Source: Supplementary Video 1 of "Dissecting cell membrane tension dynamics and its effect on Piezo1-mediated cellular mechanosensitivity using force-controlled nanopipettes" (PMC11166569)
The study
The authors use force-controlled hollow micropipettes (fluidic force microscopy: an atomic force microscope cantilever with an internal channel and a cylindrical tip, 2 µm inner diameter) to press on and suck at the membrane of single adherent human foreskin fibroblasts (HFF-1), while fluorescence imaging follows the cells' reaction to the mechanical stimulus.

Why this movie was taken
It is a first test of the method on untreated cells at 37 °C. The text links it to a combined stimulus of 25 nN indentation and 200 mbar aspiration. Green is Cal520-AM, a cytosolic calcium dye, brighter when calcium rises. Red is Sulforhodamine 101, a dye the paper calls membrane-impermeable, placed in the pipette solution to check membrane integrity. Widefield, 40x objective; the methods give 50 ms per image, but playback speed is not stated. No clock or scale bar is visible in the two frames checked; the first is green and the last red, and how the channels are arranged in between is unsure.

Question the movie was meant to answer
Does the calcium signal change in the stimulated cell or its neighbours, when and where, and where is the red dye?

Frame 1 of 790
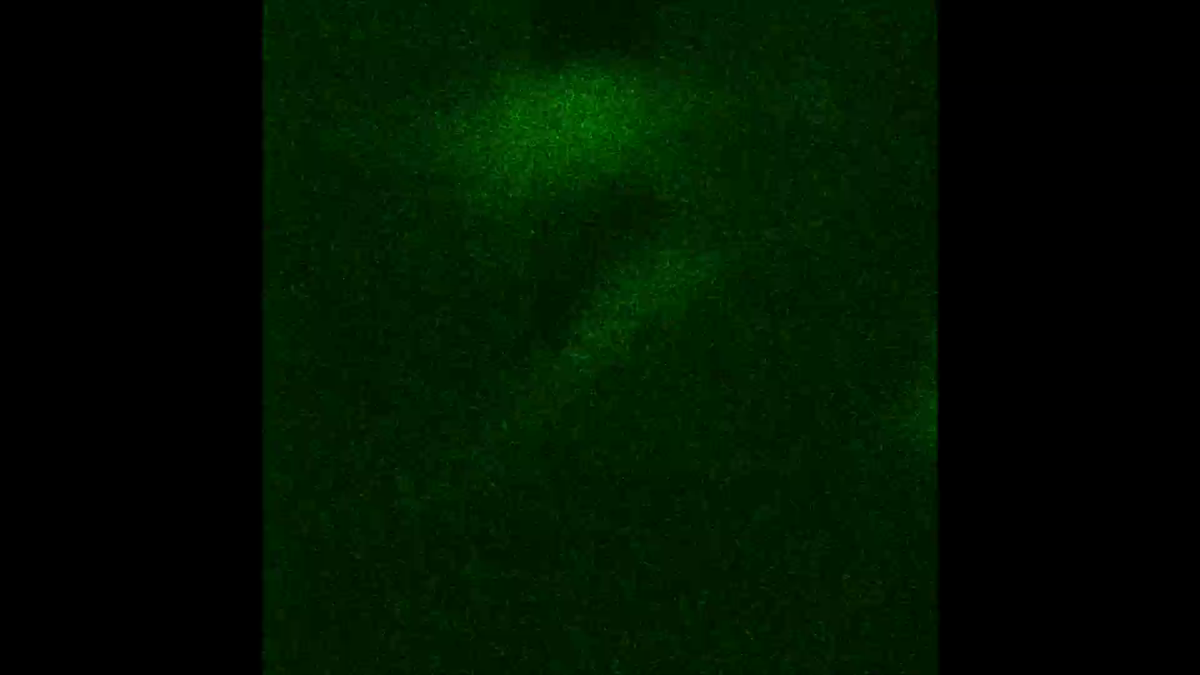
Fibroblasts keep cytosolic calcium near 100 nM, more than ten thousand times below the level outside, by pumping it out across the plasma membrane and into the endoplasmic reticulum. That gradient lets any opening act as a fast signal. In other work, membrane stretch opens mechanosensitive channels such as Piezo1, and store release through IP3 receptors can amplify the entry; a tear would also let calcium in. Neighbours can be recruited by released ATP or through gap junctions. The pipette will push on and suck at a patch about 2 µm wide, and the two dyes should help separate these routes: Cal520 reports cytosolic calcium, while Sulforhodamine 101 should enter a cell only if its membrane is breached.

Here the cells appear to be at rest, or close to it. Cal520 is faint in a broad cell body and fainter in a slender, spindle-shaped neighbour, with part of a third cell at the field's edge, and no cell shows a local hot spot. The broad cell's stronger signal need not mean higher calcium, since a single-wavelength dye in widefield also brightens with cell thickness and dye loading.

This image carries only Cal520. A straight-sided dark band beyond the broad cell is probably the cantilever blocking light, but its tip cannot be seen, so which cell will be stimulated is still unknown.

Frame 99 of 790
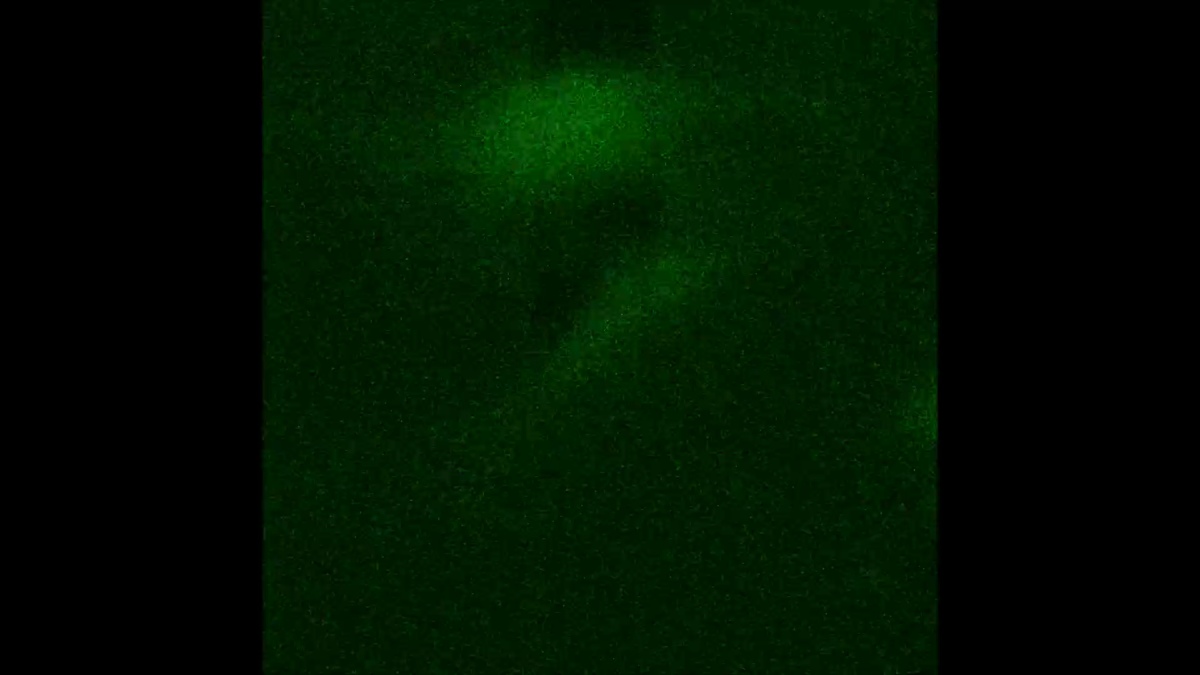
The fibroblasts are holding their resting calcium: Cal520 stays within about 2% in the broad cell and within image noise in the slender cell and the one at the field's edge. Neither a local rise nor a spreading wave appears. This steadiness makes the period a usable baseline, and suggests that entry through leak pathways is still being matched by pumping into the ER and out of the cell. It doesn't exclude small, local calcium events below the noise.

The dark band runs beyond the broad cell, reappears between it and the slender cell with the same straight edges, and stays in place, so it is very probably the cantilever. It ends over the middle of the slender cell, which makes that cell the likely target, though the frames can't show whether the tip is touching the membrane. If this is a standard FluidFM micropipette cantilever, 34 to 36 µm wide (PMC10874374), the field is about 190 µm across.

These images carry only Cal520, so they say nothing yet about membrane integrity.

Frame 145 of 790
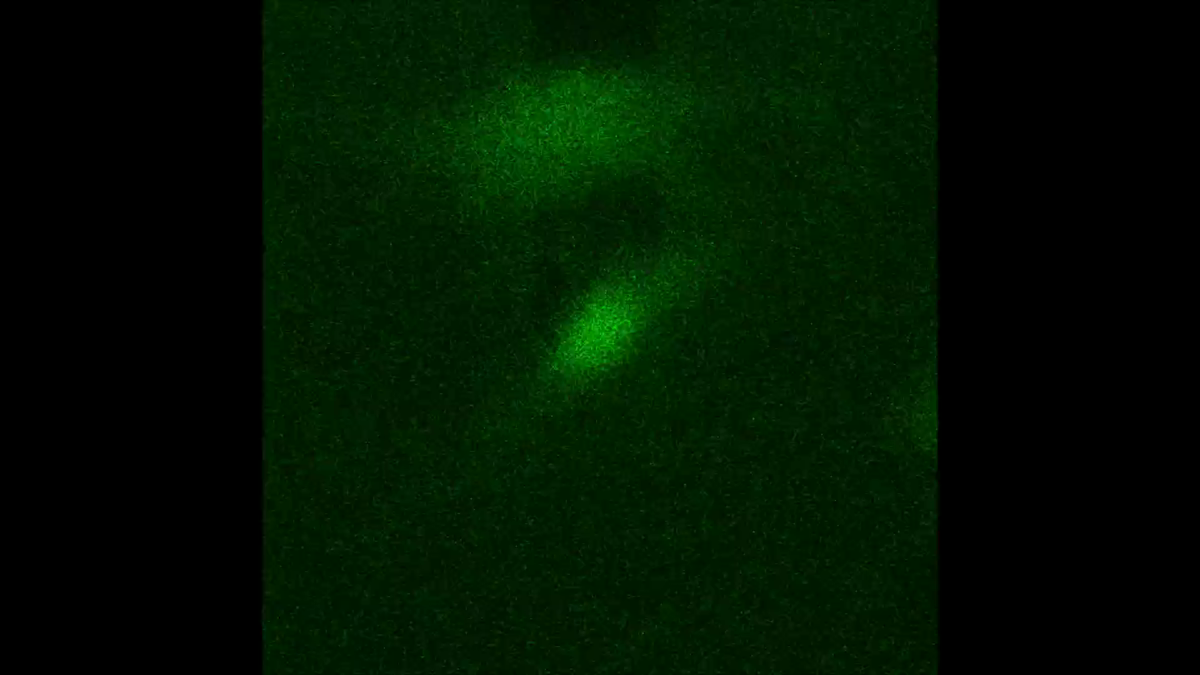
The slender fibroblast has begun a local calcium rise directly under the end of the cantilever, which makes it the stimulated cell with little doubt. Its Cal520 signal is at rest at frame 129, starts up at frame 131, and by frame 133 forms a compact hot spot partway along the cell. The signal there has doubled by about frame 137. By frame 145 the spot is brighter still and nearly three times as long, while the distant ends remain faint.

A rise confined to one place suggests a focal calcium source, probably entry through stretch-opened channels or a small tear beneath the tip. Buffers and pumps slow calcium's spread, so early on it stays concentrated near its source; ER release could be adding to it. Cell deformation alone would not readily explain such a strong, growing signal.

The broad cell and the one at the field's edge stay near baseline, so no neighbour has visibly responded. These are Cal520-only images, so they cannot rule out a breach.

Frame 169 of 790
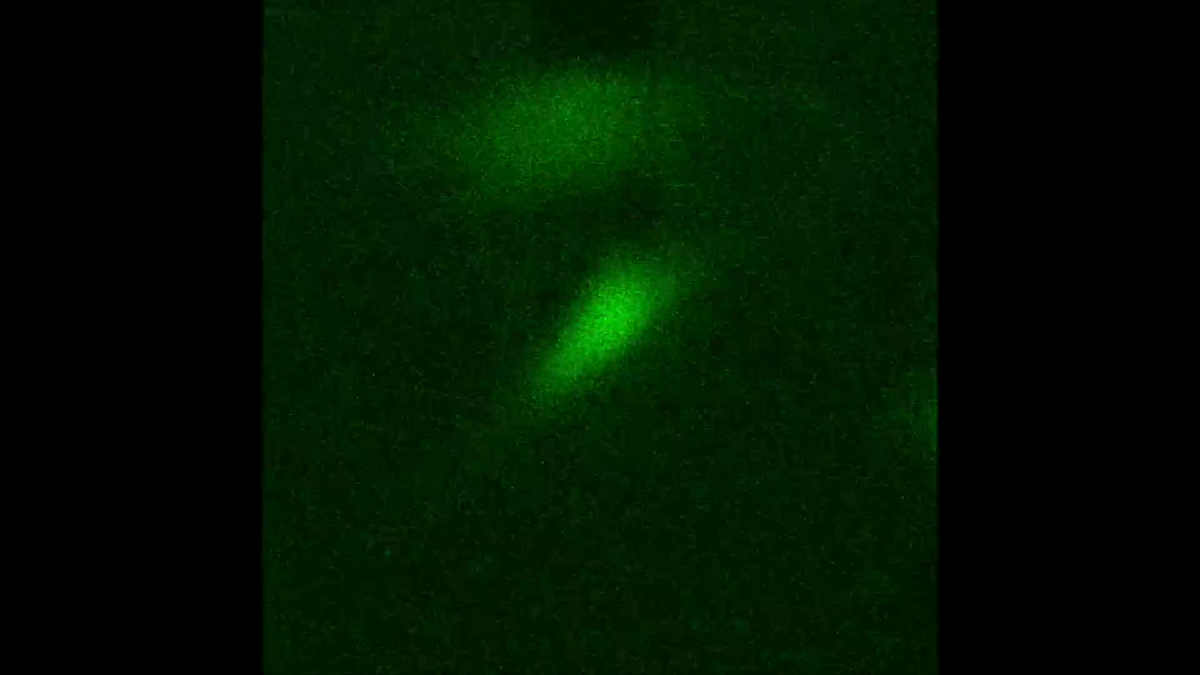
The slender fibroblast's calcium rise is turning from a local spot into a signal filling most of the cell body. Between frames 145 and 169, Cal520 brightens and spreads both ways along the cell's long axis, lengthening fastest until about frame 157 and more slowly afterwards. The brightest region also shifts somewhat toward the end nearer the broad cell, so it no longer simply marks the starting site.

The signal at the starting site keeps growing while it spreads, so calcium is still being added faster than pumps remove it; diffusion of a single early pulse would dim its centre. Continued entry at the stimulated patch, store release through IP3 receptors, or both could supply it. The shift might reflect store release or simply a thicker, dye-rich region around the nucleus.

The two neighbours stay near baseline, so the response remains confined to one cell. With Cal520 alone in view, membrane integrity is unresolved.

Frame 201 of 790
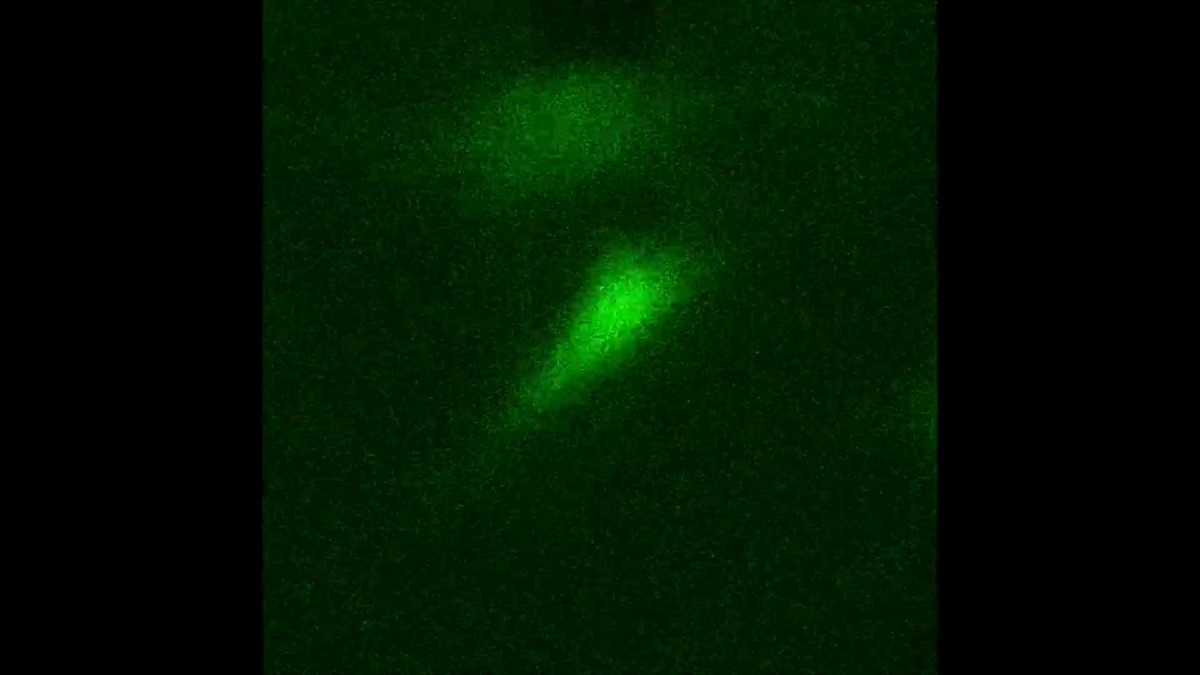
The slender fibroblast is still gaining calcium, now mainly away from the starting site. Between frames 169 and 201, the rise above rest in the wide part of the cell about doubles, while the starting site gains only about a tenth and is levelling off. Cal520 also creeps into both ends, most clearly along the tapering process that points away from the broad cell. The signal weakens and its edge blurs with distance, so this looks more like buffered diffusion from a continuing supply than a regenerative wave of ER release, although store release could still contribute.

The signal is now strongest in the wide part, toward the broad cell. As calcium evens out, Cal520 brightness should increasingly follow cell thickness and dye content, so this region is probably the thick area around the nucleus; local store release there remains possible.

Pumps have not yet overtaken the supply, since no part of the cell is clearly dimming. Both neighbours remain near baseline, giving no sign of ATP or gap-junction signalling.

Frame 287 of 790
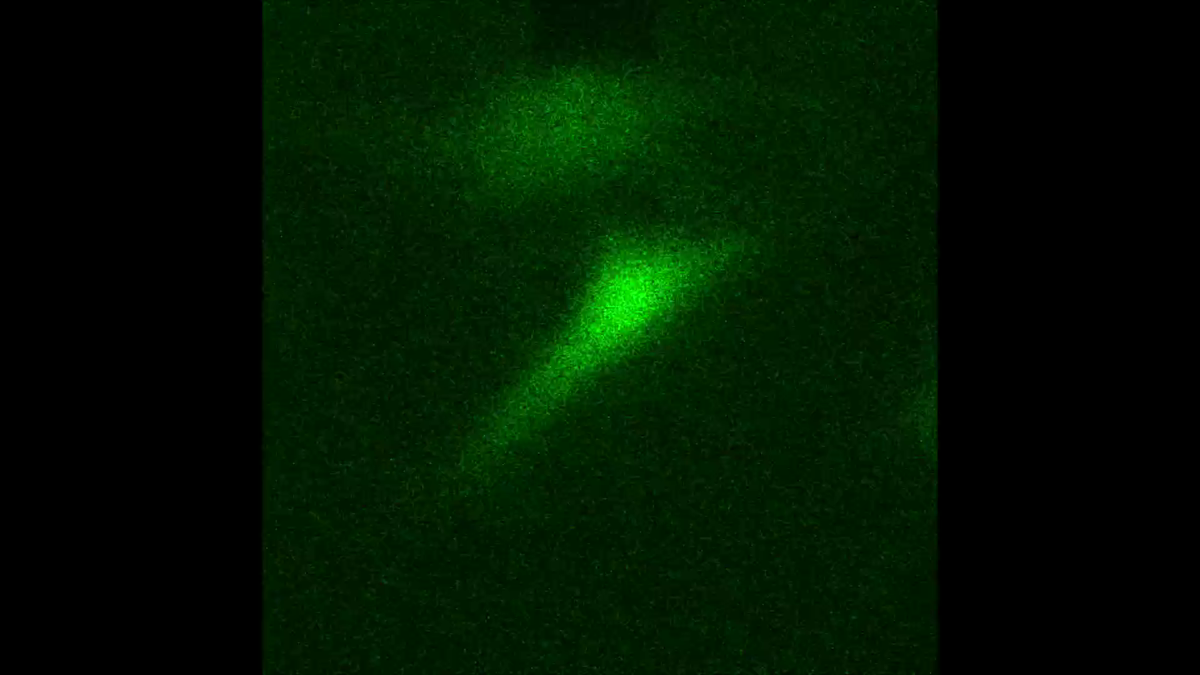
The slender fibroblast's calcium reaches its peak while it evens out along the cell. Cal520 in the wide part climbs by more than a third of its rise, mostly by about frame 231, and tops out near frame 287. The starting site does the opposite: it passes its maximum near frame 201, dims by about a tenth of its rise to frame 245, then holds. The middle of the long process fills by about frame 231, and the thin extension at the opposite end keeps filling throughout.

So calcium is leaving the starting site for the rest of the cell faster than it is replaced there, which suggests that the focal source has weakened, or that pumping has sped up. Each point reaches half its own maximum after a delay roughly proportional to its distance from the start. Diffusion with removal can give that steady pace, but so could a slow relay of store release.

By the end of the interval, supply and removal are close to balance in the body; a few clipped highlights could hide a slight further rise. Both neighbours stay near baseline, and the response is still limited to one cell.

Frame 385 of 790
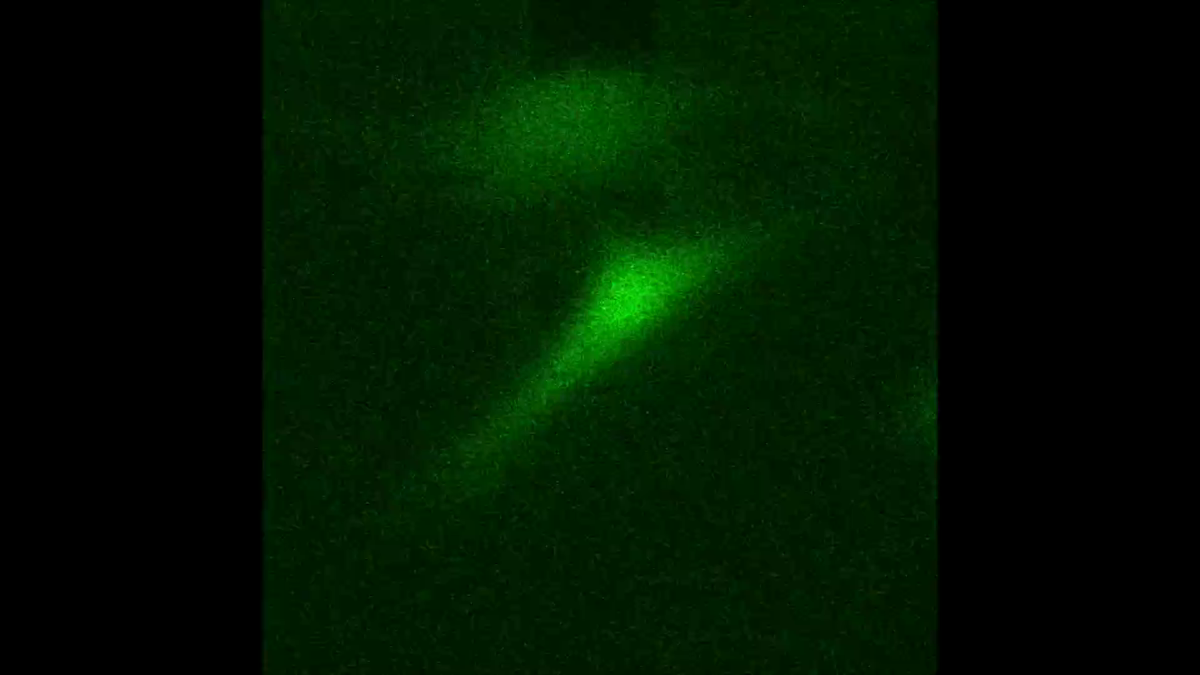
The slender fibroblast has passed its calcium peak and begun a slow recovery. Cal520 in the wide part starts to dim at about frame 300 and falls at a steady rate, losing about a sixth of its rise by frame 385; the starting site dims with it. The middle of the long process loses only a little, while the opposite extension and the far ends hold their signal or gain slightly. Some calcium is therefore probably still redistributing outward, while pumping into the ER and across the plasma membrane now exceeds a weakening supply.

The fall is far slower than the initial rise and the cell remains well above rest, so some entry or store release probably continues; slow unloading from buffers could also prolong the signal. Bleaching or dye leakage could contribute to the dimming, but the broad cell does not fade in parallel, which argues against general bleaching.

Both neighbours remain near baseline, leaving the response confined to one cell. A breach remains untested in Cal520-only images.

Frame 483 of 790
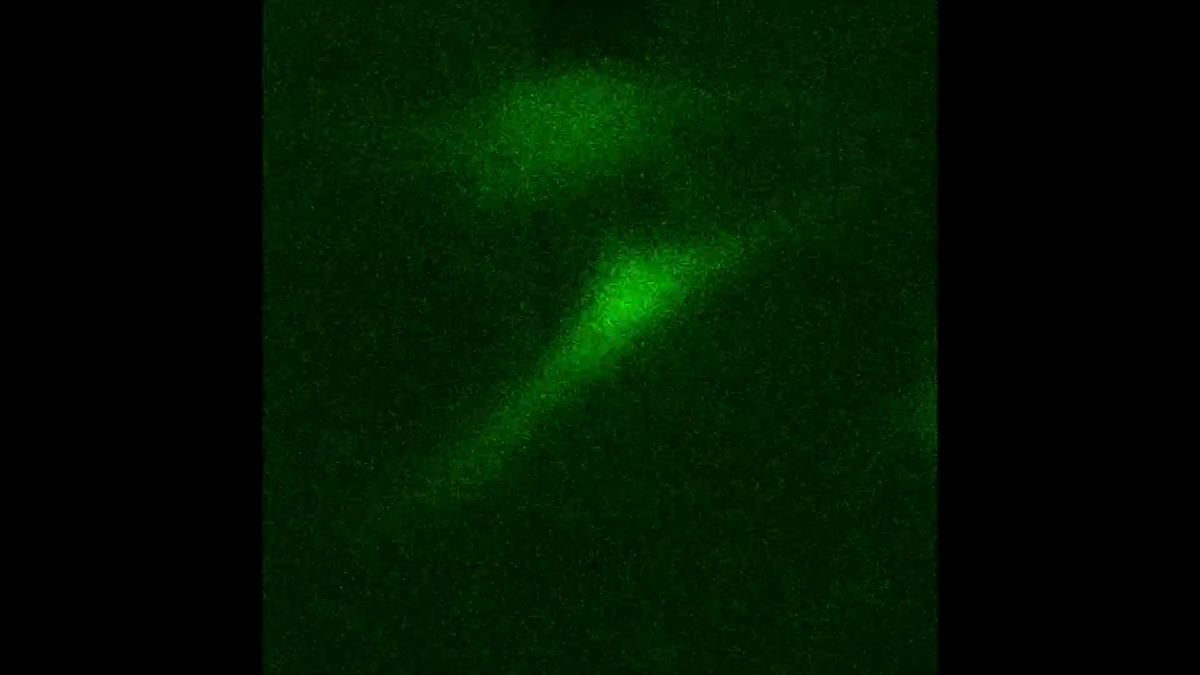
The slender fibroblast keeps recovering: calcium removal outpaces supply. Cal520 in the wide part loses about another fifth of its rise through the interval, without a sudden drop or second rise, yet stays well above its resting level. The long process changes less and its far part not at all, so the contrast between body and process shrinks. A thin process has more membrane per volume and should clear calcium quickly, so its persistence suggests that the body is still feeding it by diffusion.

The smooth fall probably reflects ER and plasma-membrane pumps working against residual entry and calcium coming off buffers. It gives no sign of repeated ER release, which in other cells often produces oscillations. Slow dye loss from this cell could add to the dimming, but the broad cell's steady signal still argues against general bleaching.

Neither neighbour has responded. Recovery alone cannot distinguish closing channels from a resealed tear.

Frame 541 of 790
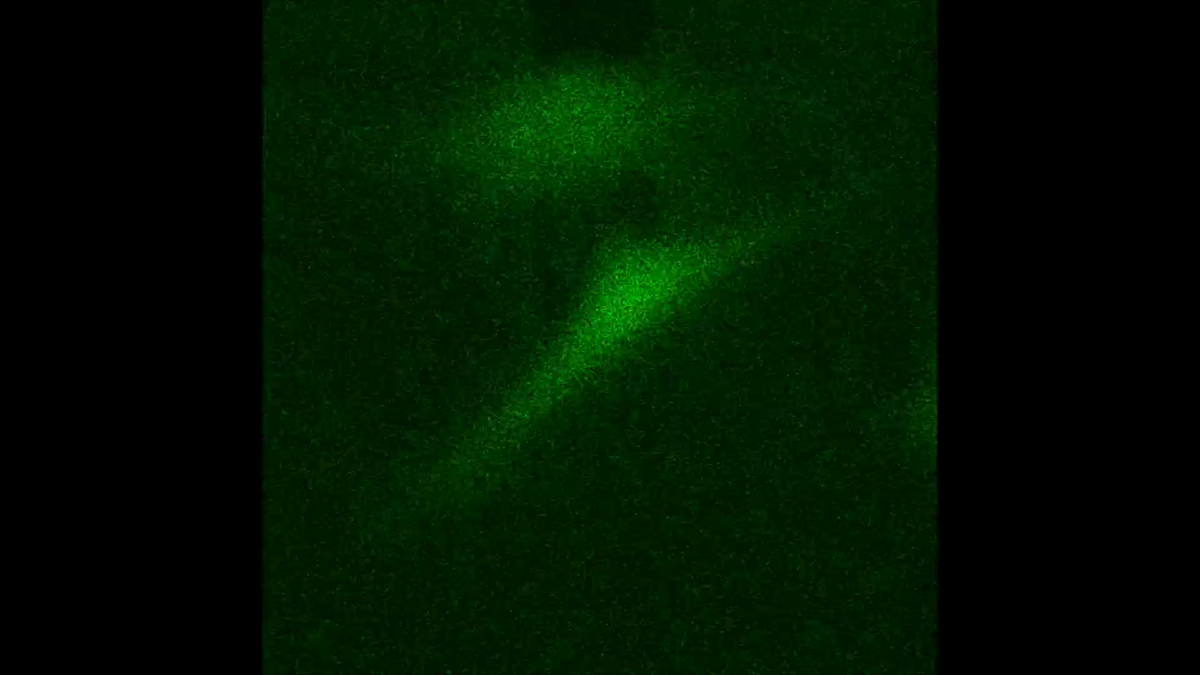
The slender fibroblast continues its recovery, and calcium falls faster for a moment. Cal520 in the body drifts down slowly, then drops between about frames 503 and 509, making the fall across that point about twice that in the preceding stretches, before returning to a slow drift with no rebound. The drop is centred on the wide part and starting site, while the long process changes little and the broad cell dips by only about 3%. A brief loss of calcium supply, for example as force or suction changed at the tip, is possible; a small shift in cell height or focus could look the same.

The body still stands well above rest and its brightest area stays in the wide part, which fits thickness and dye content and gives no sign of renewed focal entry. The cantilever shadow has not moved, so calcium is falling with the cantilever still over the cell. If the force is still applied, channel inactivation, which is characteristically fast for Piezo1 (PMC6128688), or membrane resealing could explain the weaker supply; if it has been released, channels could simply have closed. The frames cannot show which.

The neighbours show no calcium rise.

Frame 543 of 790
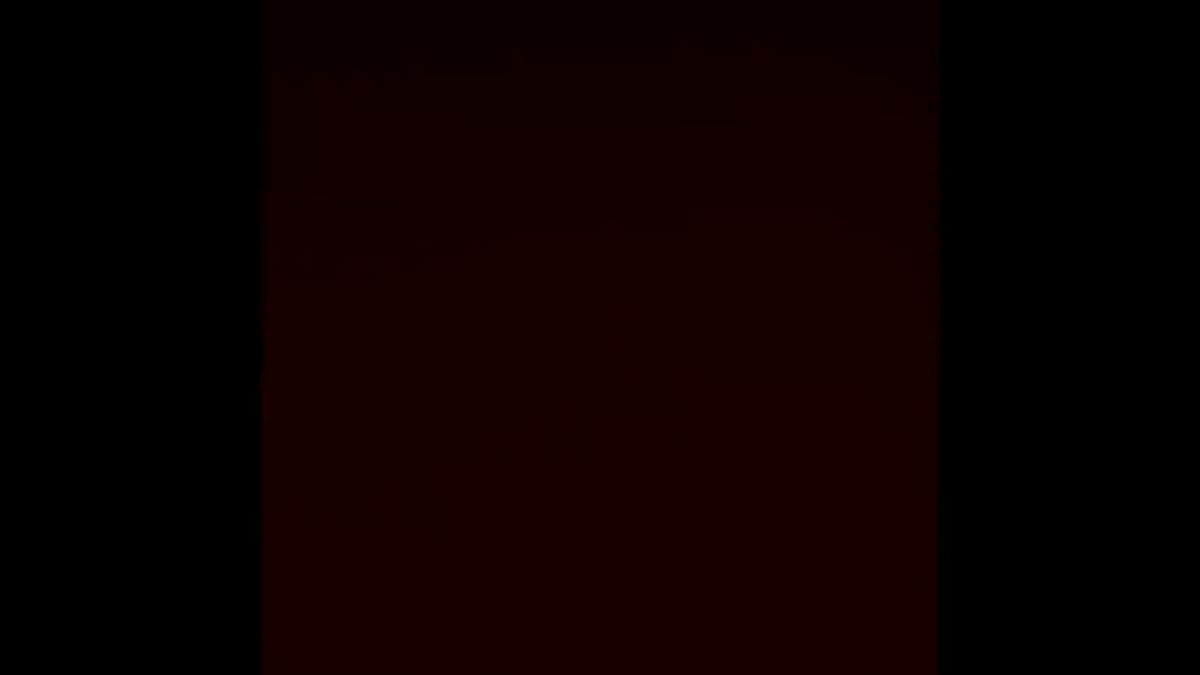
The fibroblasts' calcium can no longer be followed, because the movie has switched from Cal520 to what is evidently the Sulforhodamine 101 channel; the slender cell's sudden disappearance is not a collapse of its calcium. In this first view no cell stands out, neither the slender cell's body nor its starting site. However, the picture is still being built up after the cut, dark and blocky toward one side, so it can exclude only a strong, cell-filling signal. An intact membrane should exclude this dye, while a small or briefly open tear might admit too little to see at this level.

The timing matters. These images could follow the calcium recovery or go back to before the stimulus, in which case an unstained cell is only a baseline. No bright pipette tip is visible either, so dye delivery to the membrane is unproven.

